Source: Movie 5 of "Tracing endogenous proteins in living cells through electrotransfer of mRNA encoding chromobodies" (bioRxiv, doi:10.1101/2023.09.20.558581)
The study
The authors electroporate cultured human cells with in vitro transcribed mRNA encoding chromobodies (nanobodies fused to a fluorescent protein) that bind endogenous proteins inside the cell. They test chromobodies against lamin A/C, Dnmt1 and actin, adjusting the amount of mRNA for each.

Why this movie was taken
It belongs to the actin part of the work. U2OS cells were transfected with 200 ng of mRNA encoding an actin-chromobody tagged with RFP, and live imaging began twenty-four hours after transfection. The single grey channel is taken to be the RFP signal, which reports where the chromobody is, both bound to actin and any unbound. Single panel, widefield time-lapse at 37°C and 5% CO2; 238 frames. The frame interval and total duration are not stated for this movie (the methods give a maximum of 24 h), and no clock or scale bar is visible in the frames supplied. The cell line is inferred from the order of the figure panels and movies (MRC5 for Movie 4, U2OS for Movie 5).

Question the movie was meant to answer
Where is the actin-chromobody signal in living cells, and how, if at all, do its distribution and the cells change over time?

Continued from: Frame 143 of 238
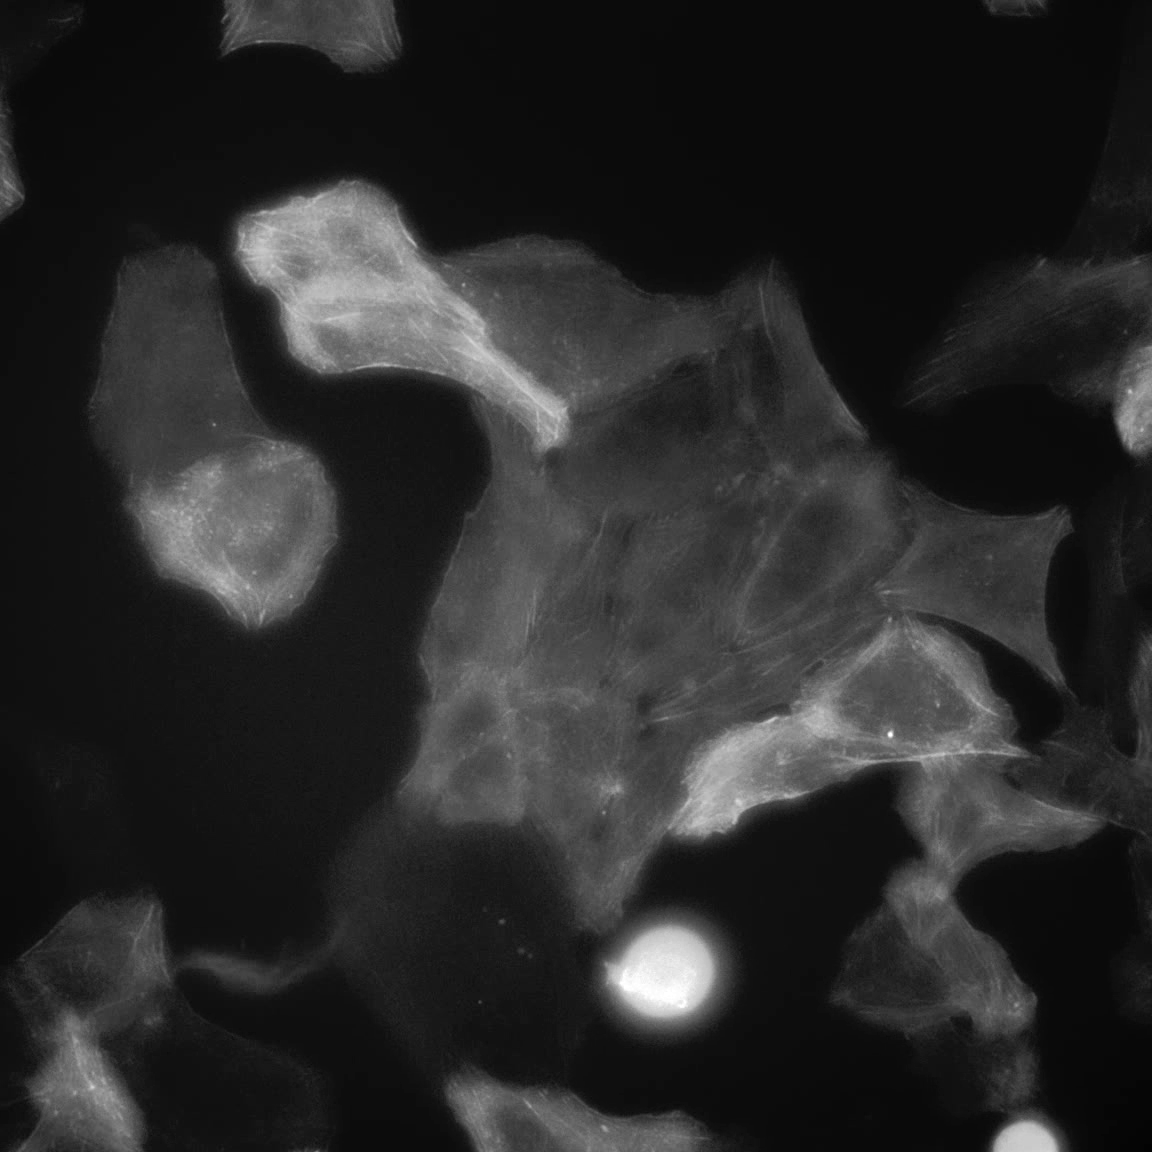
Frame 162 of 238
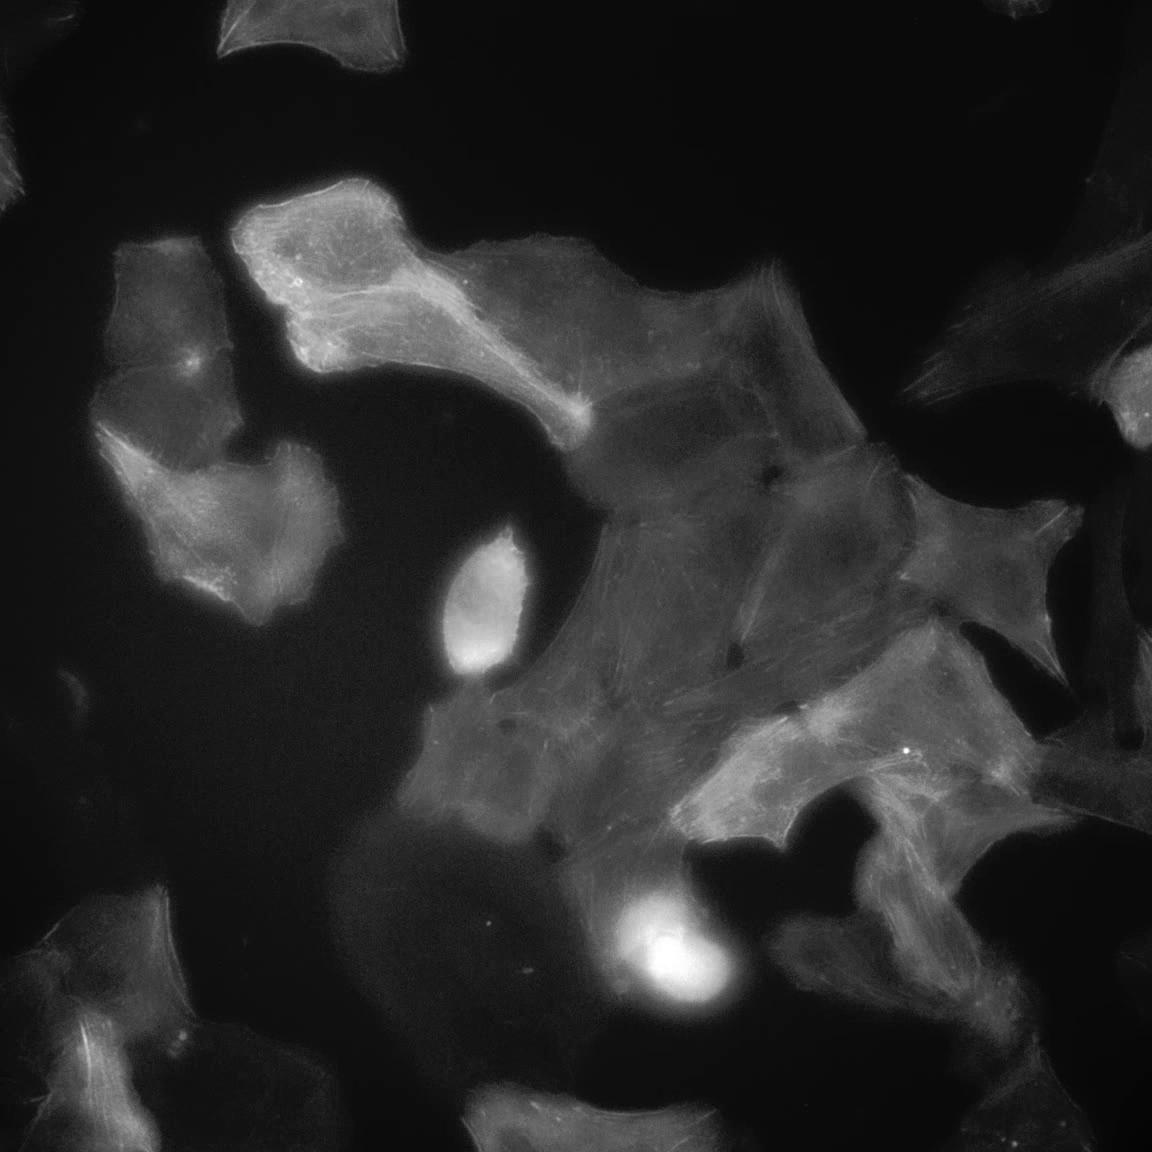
The faint cell of the isolated pair goes through a very clear division. It is still flat at frame 149, a sphere at 151-152, a bright two-lobed body by 153, and flattened again by 156 around a starburst-like actin-chromobody focus. By 162 that focus sits on a new border between two daughters, as expected for actin around a closing bridge. Its brighter neighbour, no longer joined to it along a broad edge, becomes a crescent and then spreads back into contact.

The giant cell stays spherical until 161, then abruptly becomes two unequal, blurred lobes at 162. Cytokinesis is now likely, though blebbing remains possible. It stayed round for about 22 frames against two for the faint cell, perhaps because its two probable nuclei bring extra chromosomes or centrosomes that slow spindle assembly. The sphere at the lower right edge flattens at 146 beside a bright seam, probably after dividing. A cell at the cluster's free edge contracts into a bright oval, its outcome unseen.

Below the puncta-bearing cell, its neighbour's taut lower bundle breaks up into splayed fibres as the underside becomes concave, so tension there has probably been redistributed.

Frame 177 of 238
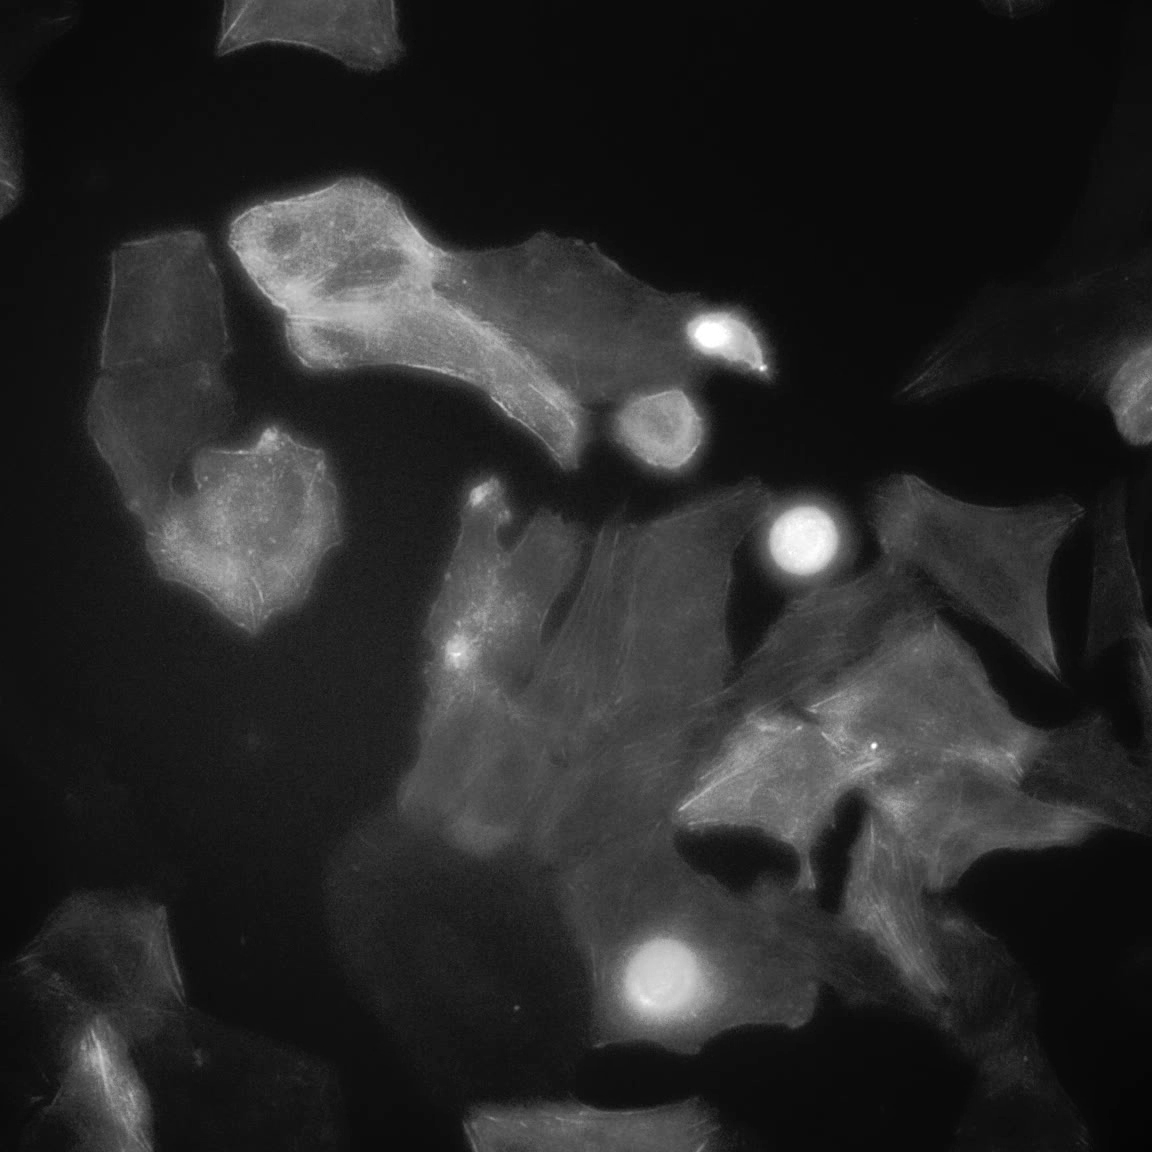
Rounding now spreads through the upper centre of the cluster and breaks its continuity. One flat cell is a bright sphere by frame 172; the fibre-lined cell at the upper right edge shrinks to a teardrop by 175-177, and the cell between them is compact by 177. The gap this opens separates the upper cells from those below, whose free edges and fibres are now exposed. Near-synchronous mitotic entry is plausible, but detachment or light stress is not excluded.

The oval free-edge cell divides: it becomes a tethered sphere, is two-lobed at 170, and by 172 respreads around a bright actin-chromobody focus, which soon dims.

The giant cell's two products behave differently. A ragged sheet spreads quickly toward open substrate, while the other body stays spherical on top of it. Only one sphere was present before frame 162, so this is probably a delayed daughter rather than an unrelated cell.

Between 166 and 170 the neighbour of the puncta-bearing cell lets go of its rear bundle, opening a cleft between the two. In the isolated pair, the focus fades but the border remains, consistent with bridge actin disassembling. The crescent-shaped neighbour withdraws its arm and compacts.

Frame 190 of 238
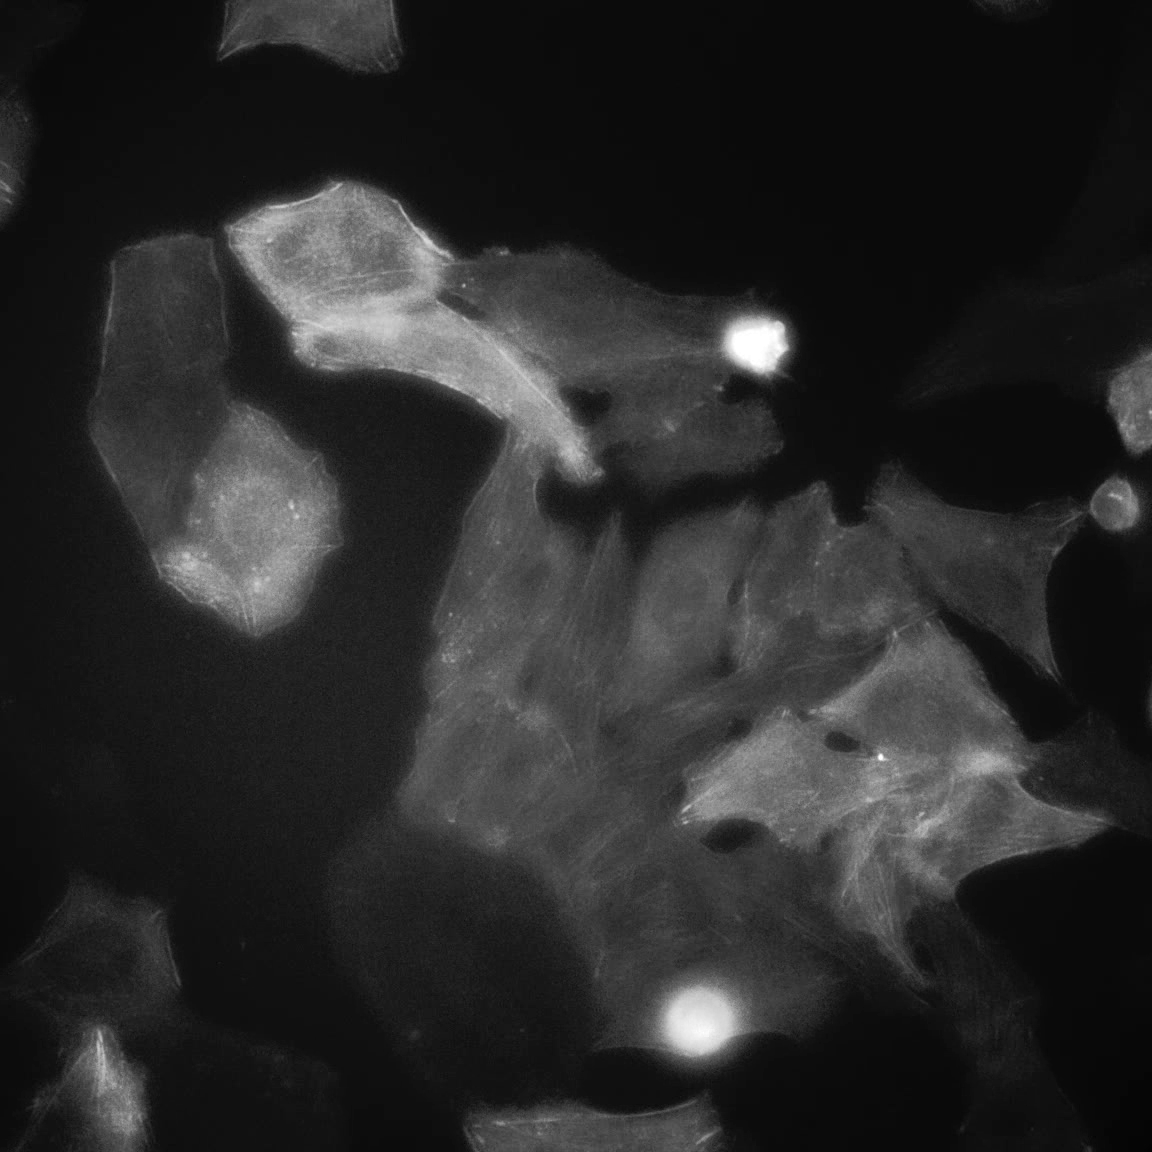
Two of the three rounded upper cells complete division, which makes mitosis a better explanation for that cluster of rounding than stress-induced detachment. The cell nearest the central sheet splits into two lobes by frame 179, then concentrates actin-chromobody along the daughters' contact before flattening and closing the gap. Its left neighbour stays spherical until 183, is two-lobed by 185, and spreads around a starburst focus that fades by 190, probably actin disassembling at the closing bridge.

The brightest cell behaves differently: its smooth sphere becomes irregular and spiky without separating, so respreading, delayed mitosis or cell damage remain possible. A thin cell at the right edge also pulls in and by 181 is a small rounded body with bright internal arcs.

The free-edge division's daughters lose their focus and extend a fibre-filled tip to the bright upper cells, rejoining the separated groups. The giant cell's round product drifts across its spread sister toward the free margin, so it has not formed firm adhesions of its own. A central cell narrows abruptly after 188, through retraction or early rounding.

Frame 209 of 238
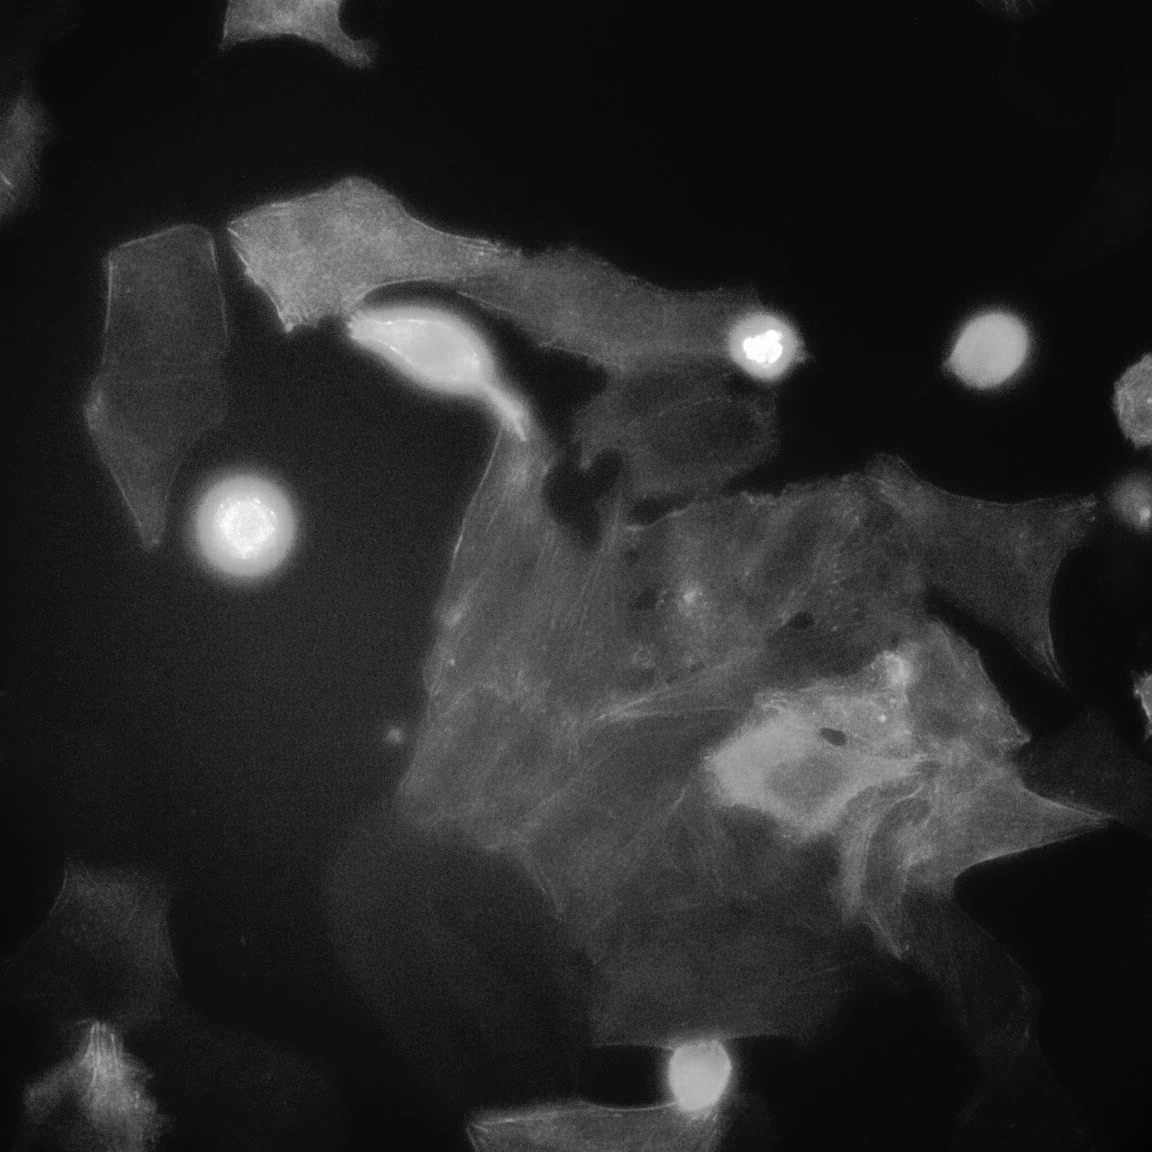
Two more cells divide while others round up, so cells expressing the probe are still cycling late in the movie. The narrowing central cell was entering mitosis: it is rounded by frame 191, a smooth sphere to 200, and by 203 an hourglass with actin-chromobody concentrated along the constriction, where an actomyosin ring would close. It is flat around a focus by 206, which fades by 209 as the gap seals. The puncta-bearing cell also divides. It rounds between 195 and 196, leaving its flat neighbour behind with a nucleus of its own, is two-lobed at 200, and respreads by 203-206 as two bodies meeting at a bright contact.

In the isolated pair, the brighter cell rounds between 205 and 206, uncovering the faint daughters. A barely visible cell at the far right also becomes a bright sphere, again because thickness concentrates probe in the light path. Mitotic entry is likely for both, but unresolved.

The lower half of the bright upper "cell" now contracts into a tailed body and parts from the upper half, confirming two cells. The earlier spiky cell stays compact far longer than dividing neighbours, with bright clumps inside a dimmer rim, favouring mitotic arrest, damage or death.

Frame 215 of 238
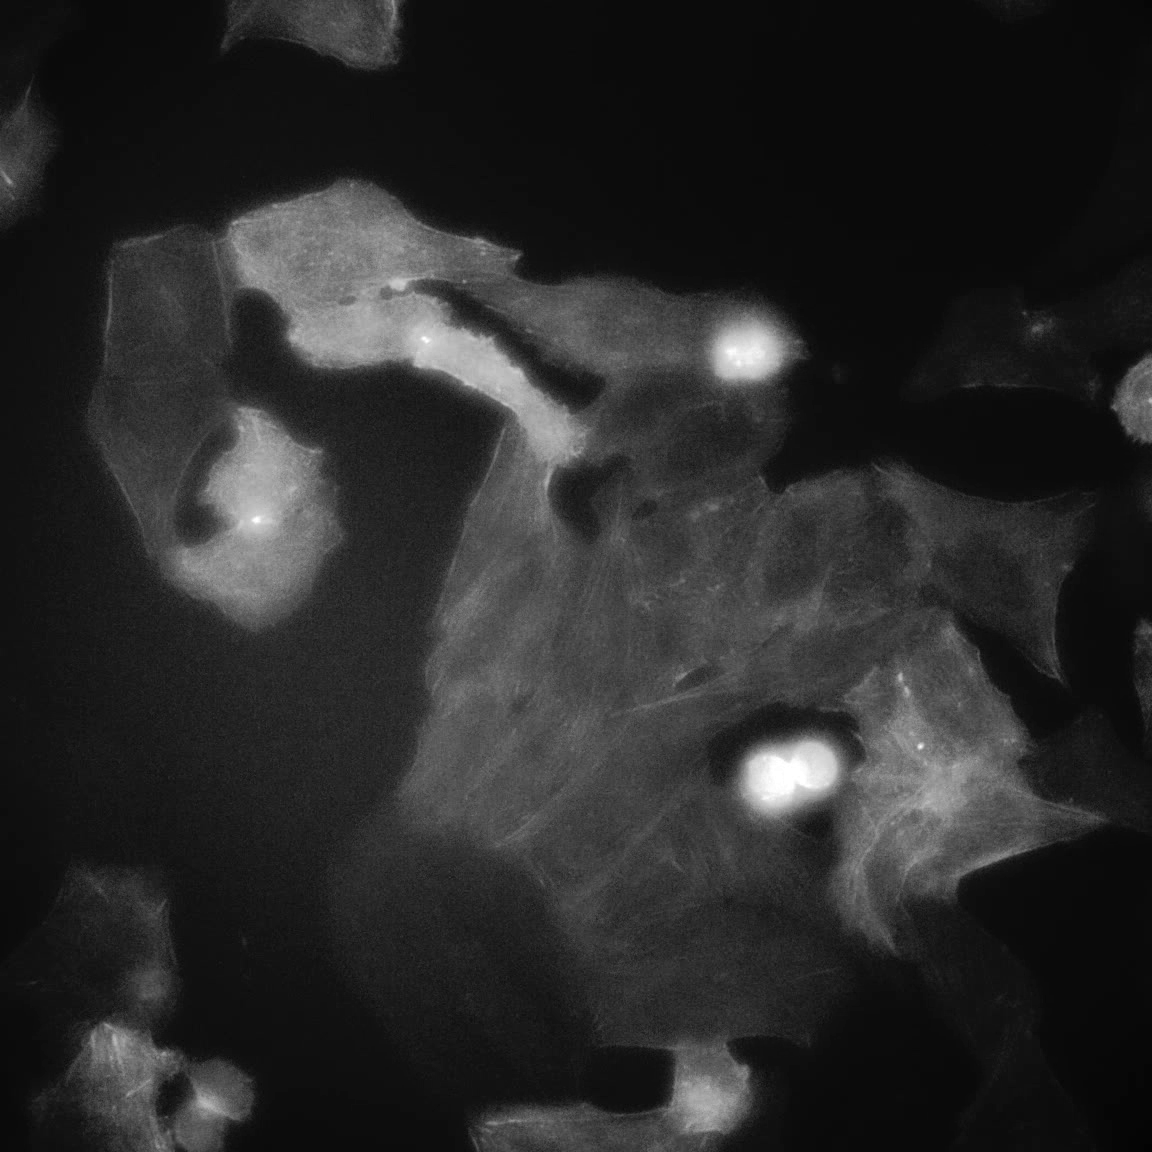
Five cells reach or complete division almost together, so cells carrying the actin-chromobody can still furrow and respread. The bright cell of the isolated pair goes furthest: a sphere at frame 209, it elongates, pinches at 211 and by 212 is deeply cleft, as an actomyosin ring would produce. Its daughters then flatten on either side of a bright focus and reach the faint daughters.

The tailed upper cell was also in mitosis. It cleaves at 211-212 without becoming fully round; one daughter spreads at once, the other a frame or two later along the retained tail, which probably kept its adhesions and guided it. The far-right sphere is two-lobed at 210 and a dim sheet around a focus by 212, confirming mitosis. The former neighbour of the puncta-bearing cell rounds from flat at 210-212 and is two-lobed by 215. A lower-left sphere becomes two touching lobes with a bright seam.

The giant cell's round product, now off its sister's sheet on open substrate, finally spreads without cleaving, about 50 frames after the giant cell split. That delay is consistent with it lacking a surface to grip rather than a second mitosis. The spiky cell stays compact, still favouring arrest or damage.

